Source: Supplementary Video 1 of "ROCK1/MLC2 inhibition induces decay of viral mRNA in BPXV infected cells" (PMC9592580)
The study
The authors infect cultured cells with buffalopox virus (BPXV), a close variant of vaccinia virus, and test what the host kinase ROCK1 and its substrate myosin light chain 2 (MLC2), which act on the cytoskeleton, do during infection. They use ROCK1 inhibitors (Thiazovivin, Y27632) and siRNA.

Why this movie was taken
It is cited with the basic description of infected cell morphology over time, without inhibitor; Supplementary Video 2 is cited for Thiazovivin treatment. According to the matching figure legend, Vero cells (African green monkey kidney) were grown in chamber slides, infected with BPXV at an MOI of 5 for 1 h and then imaged live. It is a single-panel transmitted-light view with a pink tint; no fluorescent marker is described. A black arrow is drawn on the frames; the paper does not say what it marks. The PowerDirector text is a video-editor watermark. No clock or scale bar is visible in the frames supplied, and the frame interval is not stated.

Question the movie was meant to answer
Does the morphology of the cells change over time after BPXV infection, and if so, how and in which cells?

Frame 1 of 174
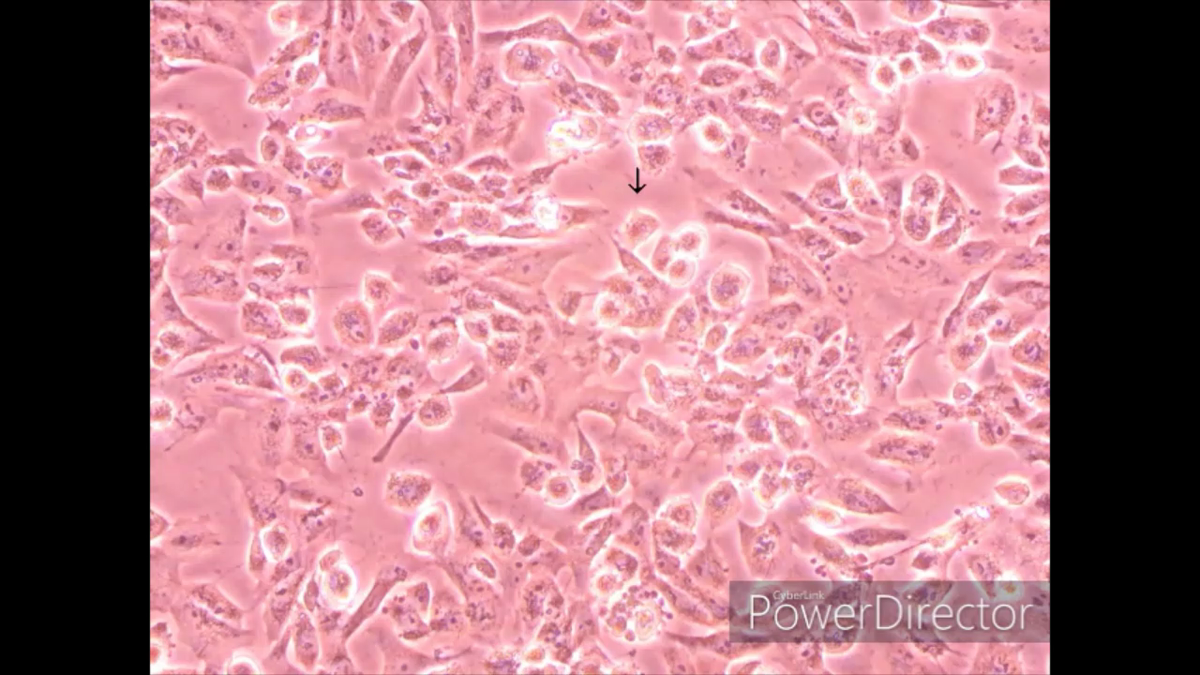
These Vero cells are adherent kidney epithelial cells whose shape is set by a balance: integrin adhesions and actin-driven protrusion spread them on the glass, while cortical actomyosin pulls them inward. ROCK1 raises that inward tension by promoting phosphorylation of MLC2, both directly and by inhibiting myosin phosphatase, so myosin II contracts harder. Buffalopox virus replicates entirely in the cytoplasm. In HeLa cells infected with the closely related vaccinia virus, cells contract and bleb within the first few hours through RhoC–ROCK signalling, independently of apoptosis, and later respread (PMC5425256). At an MOI of 5, nearly every cell should have received virus, so the movie can ask whether cells change shape, and whether they do so together.

At this first frame the culture is already mixed. Many cells remain flat, polygonal or spindle-shaped, with granular cytoplasm and tapering processes. Others, single or in small clusters such as those below the arrow, have rounded up and become thick enough to carry bright phase halos. Some cells also bear rounded bodies on their borders: a refractile cell in the crowded region far below the arrow is ringed by them, and the granular cell above the arrow has small knobs on its free margin. These look like blebs, but a single frame cannot separate blebs from vesicles or debris. Rounding could reflect early virus-induced contraction, but mitosis, dying cells or incomplete spreading would look similar, and there is no uninfected control here. Virus particles cannot be resolved in this view.

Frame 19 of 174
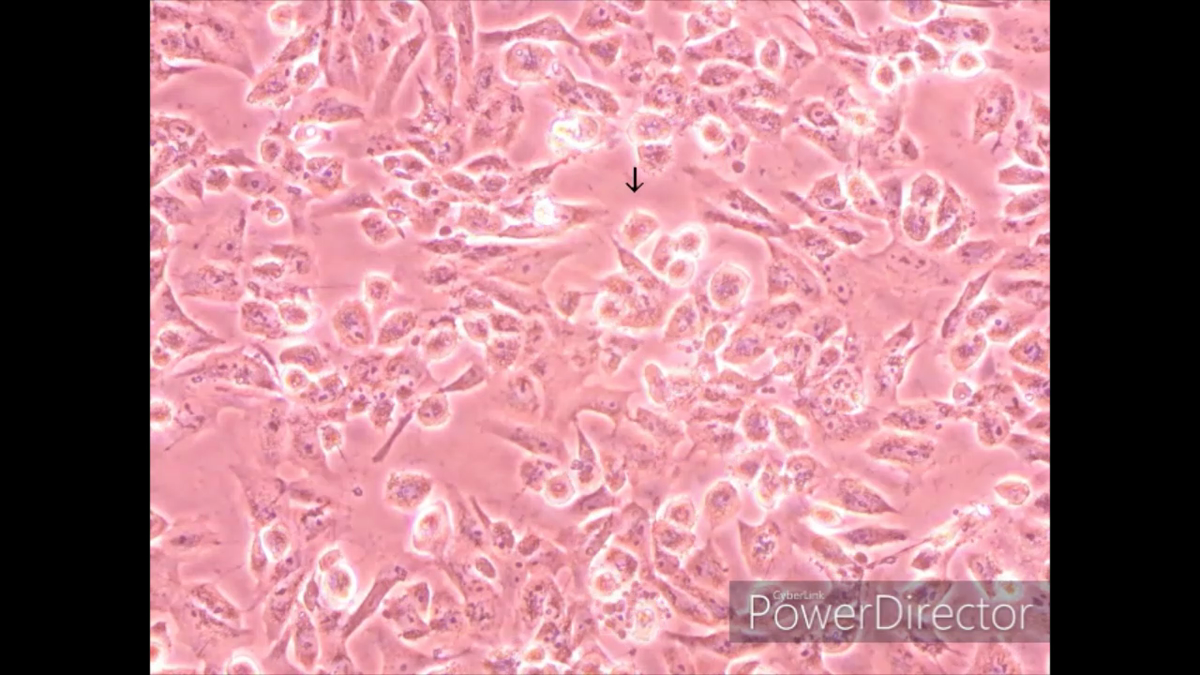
Some cells are already blebbing while the rest of the culture holds still. Around the refractile cell in the crowded lower region, rounded bulges swell, merge and vanish almost from one image to the next, and a cell beside a thin, beaded process not far away does the same. Near the long bright spindle cell to the left of the arrow, and in the left-hand cluster, round bodies appear and disappear close to one spot, some more than once; the granular cell above the arrow grows and loses small knobs on its free margin. Because these bodies come and go beside the same cells without travelling away, they are better read as bleb cycles than as debris drifting in the medium. In such a cycle, contractile pressure lifts membrane off the cortex, and rebuilt actin and myosin draw it back.

The other cells look mechanically balanced: spread cells stay spread, the cluster below the arrow keeps its halos and spacing, and spindle cells keep their tapered processes. Blebbing is therefore scattered, not a synchronized wave. In vaccinia-infected HeLa cells contraction begins around 2 hours after infection, together with expression of the viral protein F11 (PMC5425256), so these cells could be past that point. They could equally be dying, and the frames report neither ROCK1 activity nor MLC2 phosphorylation.

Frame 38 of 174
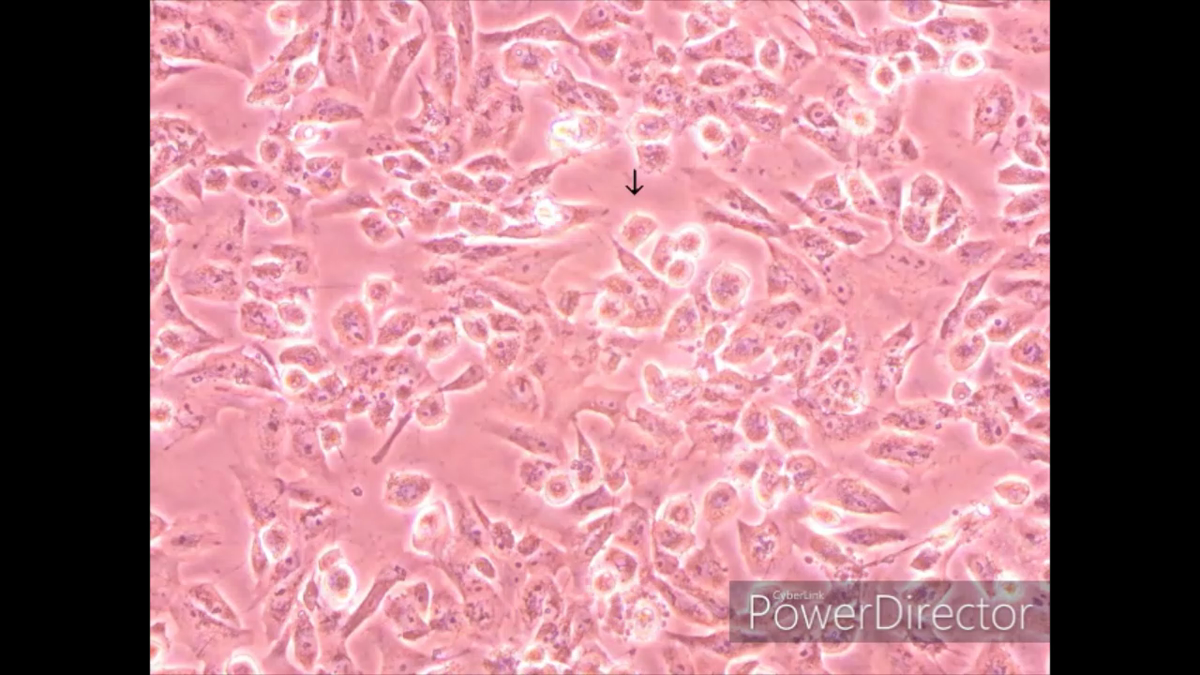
Most cells still hold their mechanical balance: spread Vero cells remain anchored with their processes extended, and rounded cells keep their halos. The arrowed cell begins to depart from it. Its free margin facing the gap has drawn in slightly and its outline looks more angular, while its side toward the neighbouring spindle cell stays put. This is a small local loss of spread area, in which cortical tension slightly exceeds adhesion and protrusion at one edge. Early virus-driven actomyosin contraction could do this, but so could ordinary margin fluctuation. The arrow has also been moved slightly toward this cell, so the authors may be following it. In the left-hand cluster, the uppermost cell, which tapers down between two neighbours, also starts to pull in and brighten.

Blebbing continues elsewhere. The refractile cell in the crowded lower region keeps replacing its ring of bulges, and the granular cell above the arrow puts out a knob at its lower corner and takes it back. The arrowed cell itself shows no blebs, and the rounded cluster beside it does not contract with it. Any response at this stage is therefore confined to single cells, not synchronized, despite the high viral dose.

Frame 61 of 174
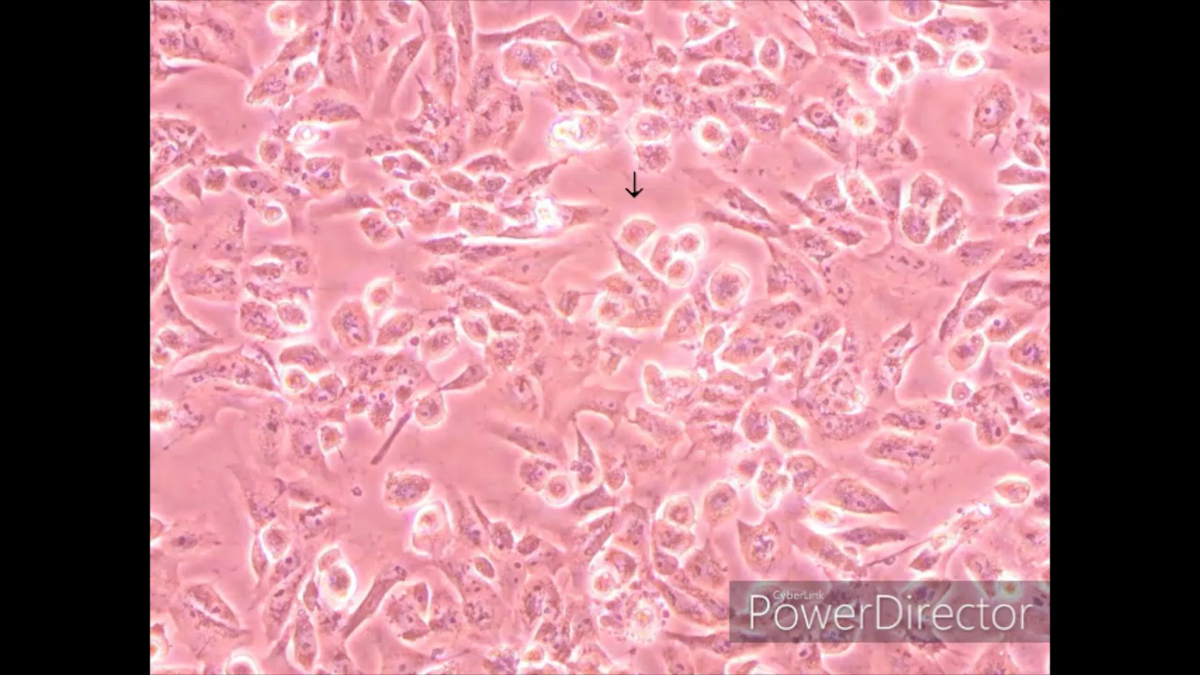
The cell below the arrow continues to lose spread area, which strengthens the earlier tentative reading of a local retraction. Its free margin has drawn farther back from the gap and smoothed from an angular edge into a dome. One corner still tapers to a point, and the side facing the spindle cell holds. That asymmetry suggests cortical tension pulling in a weakly held edge while adhesions, or contact with the neighbour, still restrain the rest. The movement is gradual and this cell forms no blebs, so it looks more like slow actomyosin shortening or adhesion loss than a violent collapse. Virus-induced contraction through ROCK1 and MLC2 is a plausible cause, but ordinary edge retraction during migration would look similar.

A second cell is rounding independently. The uppermost cell of the left-hand cluster draws its lower end up from between its neighbours and thickens into a bright, haloed body with one remaining pointed corner. Meanwhile the refractile cell in the crowded lower region and the granular cell above the arrow go on blebbing, and most spindle and polygonal cells stay spread. Rounding and blebbing thus run in parallel in different cells, and neither sweeps through the culture.

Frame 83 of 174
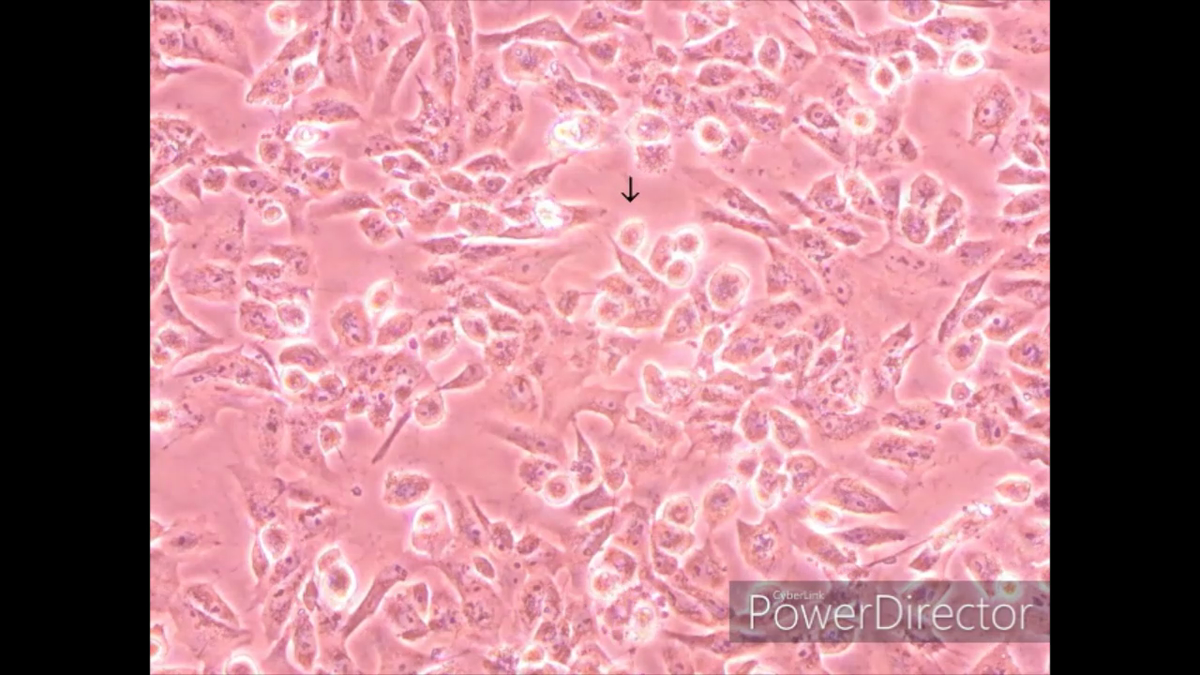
The cell below the arrow gives up its last extended hold. After little change, its tapered corner toward the neighbouring cluster is drawn in quickly, within about ten frames around frames 72 to 80, leaving a compact oval with a halo almost all round, a sign that it has become thicker. The abruptness suggests that an adhesion there let go under tension; with that anchor gone, cortical tension can probably pull the whole cell toward a sphere. The cell stays in place against the spindle cell, so it has lost spread area without detaching. This makes migration a weaker explanation, because the cell advances no new leading edge as it retracts. Actomyosin contraction through ROCK1 and MLC2 fits, but adhesion loss or mitotic rounding, which also uses Rho–ROCK signalling, remains possible.

It now resembles the rounded cells beside it, which may have arrived by the same route before filming. It rounds without visible blebs, whereas the granular cell above the arrow keeps its footprint while small blebs swell and subside along its ragged free margin, and the refractile cell in the lower region keeps blebbing vigorously. Losing spread area and blebbing are therefore separable here. Most other cells hold their shape, so the response remains asynchronous.

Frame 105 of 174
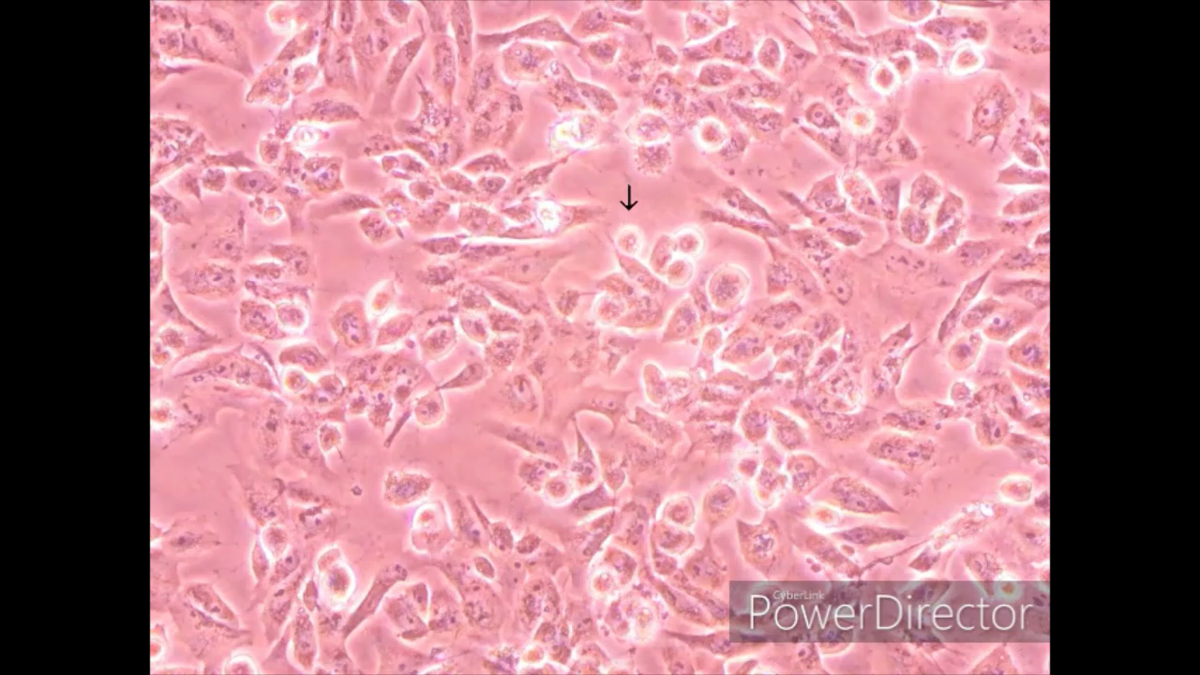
The cell below the arrow keeps rounding, and faster than before now that its last corner is free. Its upright oval shortens into a smaller, nearly circular profile with a thicker halo, and its granular contents gather toward the middle. Its free edge draws toward the spindle cell rather than advancing into the gap. Cortical actomyosin is probably pulling fairly evenly now that few spread attachments remain, and the cell grows taller as its footprint shrinks. No division furrow or blebs are visible on it, but mitotic rounding is still not excluded.

Another cell responds in a different way: the slender, rod-like cell in the left-hand cluster holds its length until about frame 98, then draws in its free end by roughly a third of that length within seven frames. So sudden a recoil suggests that an adhesion at the tip gave way under tension. Process retraction can use Rho–ROCK-driven myosin, though this could be ordinary tail withdrawal. The granular cell above the arrow and the refractile cell in the lower region go on blebbing. Most neighbours hold their shape, so responses remain scattered. Their link to infection or MLC2 is an inference.

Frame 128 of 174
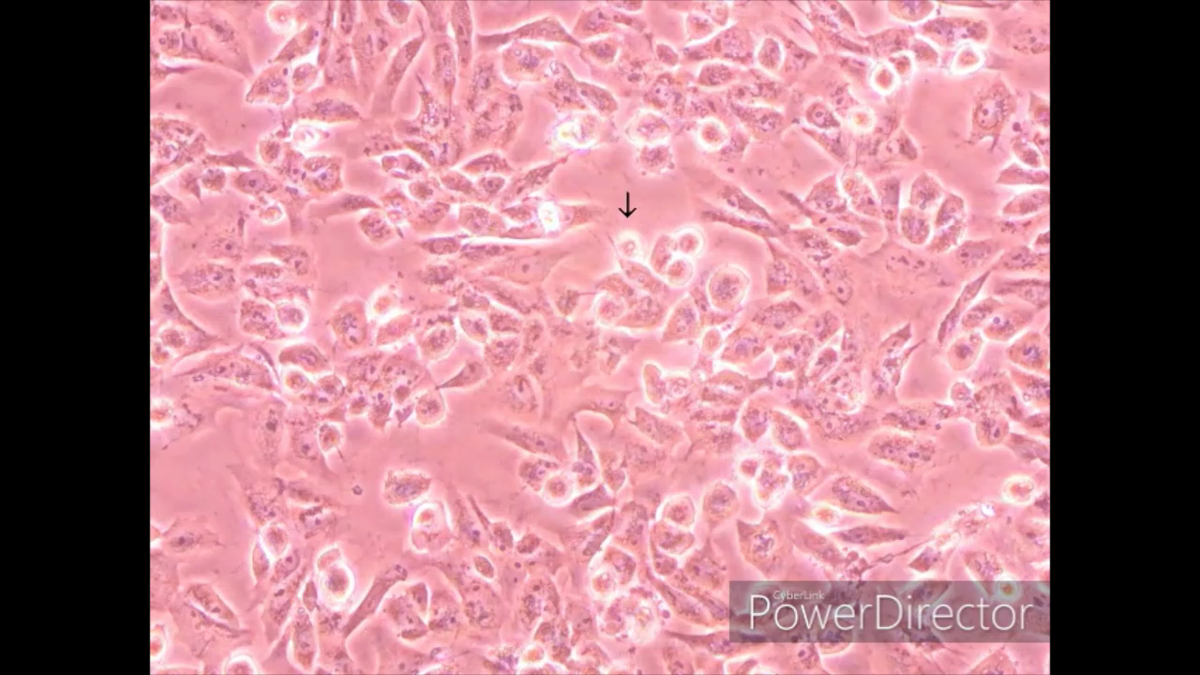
Several separate cells now lose spread area together. The granular cell above the arrow, whose blebs had so far come and gone on a nearly constant footprint, pulls away from the cell above it and becomes a smaller, haloed body, with blebs swelling on its side and lower corners. In the left-hand cluster, the rod-like cell keeps shortening through the whole interval, until less than a third of its original length remains. The bright, tapered cell at the top of that cluster loses its last pointed corner and rounds up, leaving specks where the corner had been. A pointed cell at the edge of a gap on the opposite side of the culture also draws in its tip and becomes a ring-haloed sphere.

The arrowed cell shrinks further, its dark interior closing to a small centre inside a broad halo, though the halo may exaggerate the loss. Beside it, the spindle cell's tapered end begins to thin. For the arrowed cell, mitotic rounding becomes less likely, because no chromosome plate or furrow appears, while apoptotic shrinkage remains possible. Excess actomyosin tension, perhaps raised by ROCK1 acting on MLC2, would explain these changes, as would weakening adhesions. Most cells still stay spread, so responses remain staggered despite the high viral dose.

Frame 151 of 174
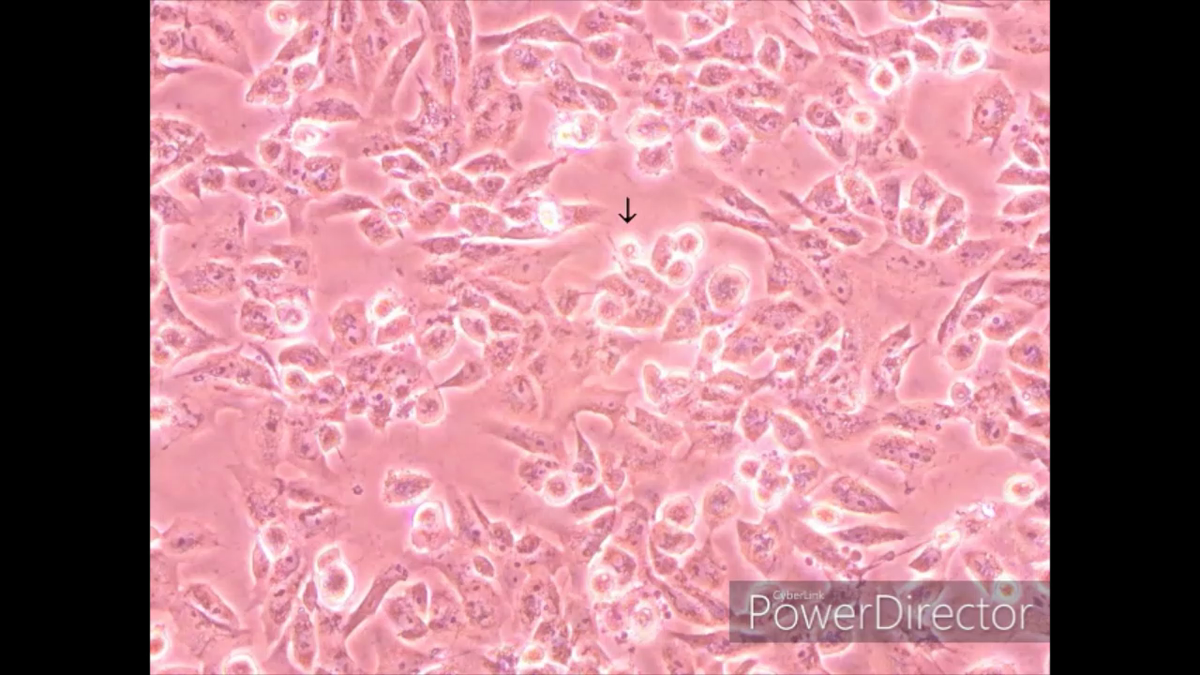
The granular cell above the arrow, having lost footprint, now makes larger blebs. Two bulges swell at its base, a broad lobe nearly half as wide as the cell replaces them near frame 140 and shrinks away, and a new one projects from an upper corner by the end. Growth followed by withdrawal at changing places marks live blebbing. Larger blebs would be expected if retraction raised cortical tension and left slack membrane, so that pressure drives more cytoplasm through weak spots in the membrane–cortex attachment.

The arrowed cell has passed from rapid loss of spread area into slow compaction. It settles slightly closer to the spindle cell, still attached, with little footprint left to lose. No furrow appears and it does not respread, which further weakens mitosis; continued shrinkage keeps apoptosis possible alongside ROCK1–MLC2-driven contraction. The spindle cell next to it pulls back its own tapered end, leaving only a thin strand like a retraction fibre.

In the left-hand cluster, the rod-like cell collapses into a small, knobbly body, and specks gather on the free side of the cell that had just rounded, which could be small blebs or shed fragments. Most other spindle cells hold their shape, so contraction still has not spread through the culture.

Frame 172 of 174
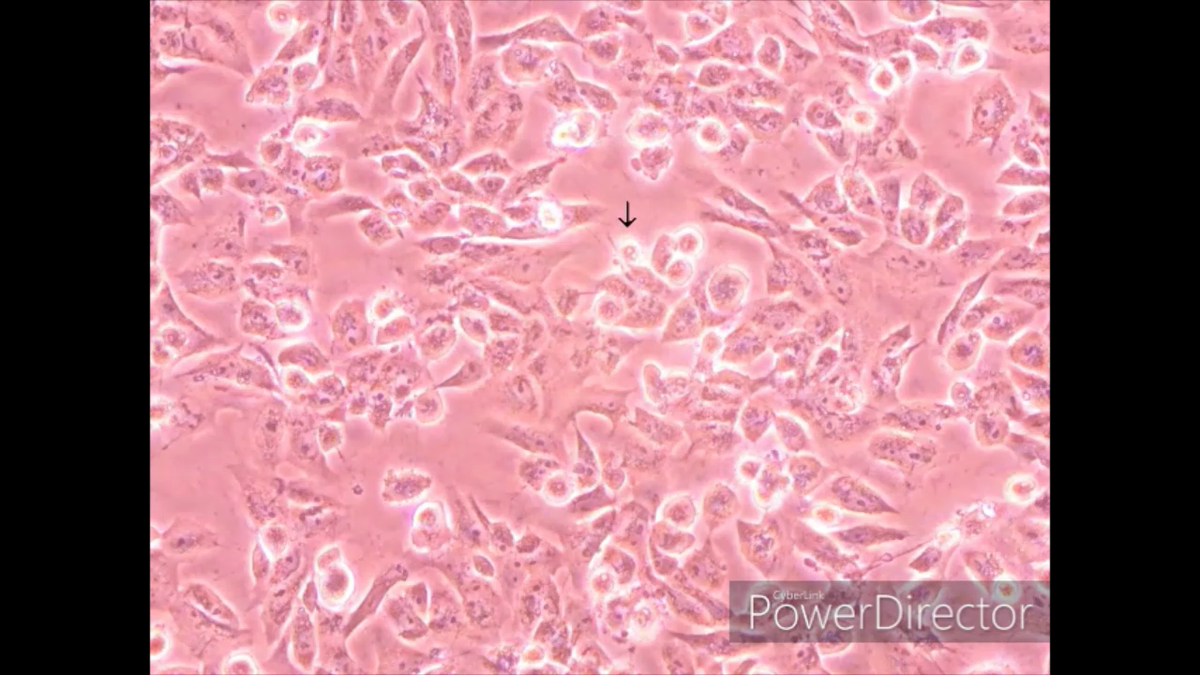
The granular cell above the arrow keeps blebbing, and several blebs are now present at once. Rounded bulges appear on its upper shoulder and fade, others swell on its opposite side and low on its border, and by the end a larger smooth lobe stands out from its side with another at its base, while the cell body becomes smaller and more angular. Blebs form where contractile pressure pushes cytoplasm out under membrane that has come off the cortex; they shrink when actin and myosin rebuild beneath it. ROCK1 phosphorylation of MLC2 would supply that pressure. Apoptosis remains a rival, since caspase-cleaved ROCK1 drives the same contraction and blebbing in dying cells (PMC11139034), whereas vaccinia-induced blebbing is described as independent of apoptosis (PMC5425256).

The arrowed cell stays compact without respreading. A small round body swells late beside the strand left by its spindle neighbour, possibly a bleb or a fragment. The refractile cell in the lower region still changes its ring of bulges, and the specks beside the rounded cell in the left-hand cluster become more numerous.

Most other cells hold their shape. Rounding, retraction and blebbing therefore occur in scattered cells, and without an uninfected control the movie cannot assign them to the virus.

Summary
Vero cells stay spread while adhesion and actin protrusion balance cortical actomyosin tension, which ROCK1 raises by promoting MLC2 phosphorylation. Times are frame numbers, as the interval is unknown. At frame 1 the culture already mixes spread and rounded cells, and some cells bleb from then on: a refractile cell in the crowded lower region throughout, and the granular cell above the arrow with small blebs. Between 19 and 38 the arrowed cell begins to retract its free margin. It loses its last tapered corner around 72 to 80, is nearly circular by 105, and after 128 only compacts slowly, without dividing or respreading. A tapered cell in the left-hand cluster rounds from about 38 and loses its last corner near 128. A rod-like cell there recoils at about 98 to 105 and keeps shortening until it is a small knobbly body near 140. The granular cell loses footprint between 105 and 128 and then makes larger blebs to the end. Most cells keep their shape. Tension exceeding adhesion probably drives these changes, with pressure forming blebs where membrane leaves the cortex. Apoptosis could look similar, and the movie shows neither viral gene expression nor MLC2 phosphorylation.

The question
Partly answered. Morphology does change during infection, in scattered cells rather than across the culture. The arrowed cell goes from spread and angular to round and compact (frames 38, 61, 83, 105 and 128), and at least two other cells round, one in the left-hand cluster and one beside a gap on the opposite side. The rod-like cell collapses (98 to 140). Blebbing runs from frame 1 to 172 in a few cells. Most spindle and polygonal neighbours change little. The movie does not show that the virus causes these changes, because there is no uninfected control, infection marker or clock. It cannot test ROCK1 alone. In the companion video cited for Thiazovivin, short-lived bleb-like spots counted the same way are more than ten times rarer per image area, which fits ROCK-dependent blebbing, but that is one field each, at unstated intervals and perhaps different magnification.

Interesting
First, the arrowed cell rounds without visible blebs, whereas the granular cell blebs from the start, and its blebs enlarge once it has retracted. The difference could reflect membrane–cortex attachment or infection stage, or separate contraction from apoptosis. I am confident of the difference, not its cause. Imaging a caspase reporter with labelled myosin, with and without a caspase inhibitor, would test this.

Second, only some cells respond although Poisson statistics at an MOI of 5 predict that over 99% receive virus, and none clearly respreads, although vaccinia-infected HeLa cells do so after contracting (PMC5425256). Viral gene expression or adhesion may vary between cells, the movie may be too short, or the responders may be dying independently. I am confident of the asynchrony, less so that it reflects infection. An early-promoter fluorescent virus beside mock-infected cells would test it.

Third, the spindle neighbour below the arrowed cell withdraws its tapered end between about 117 and 140, leaving a thin strand, after the arrowed cell has rounded against it. The rounding cell may have pulled on it or released a shared attachment, or the neighbour may be contracting by itself. I am fairly confident of the withdrawal, not of the link. Traction-force microscopy with a junction marker, or laser-cutting the contact, would test it.

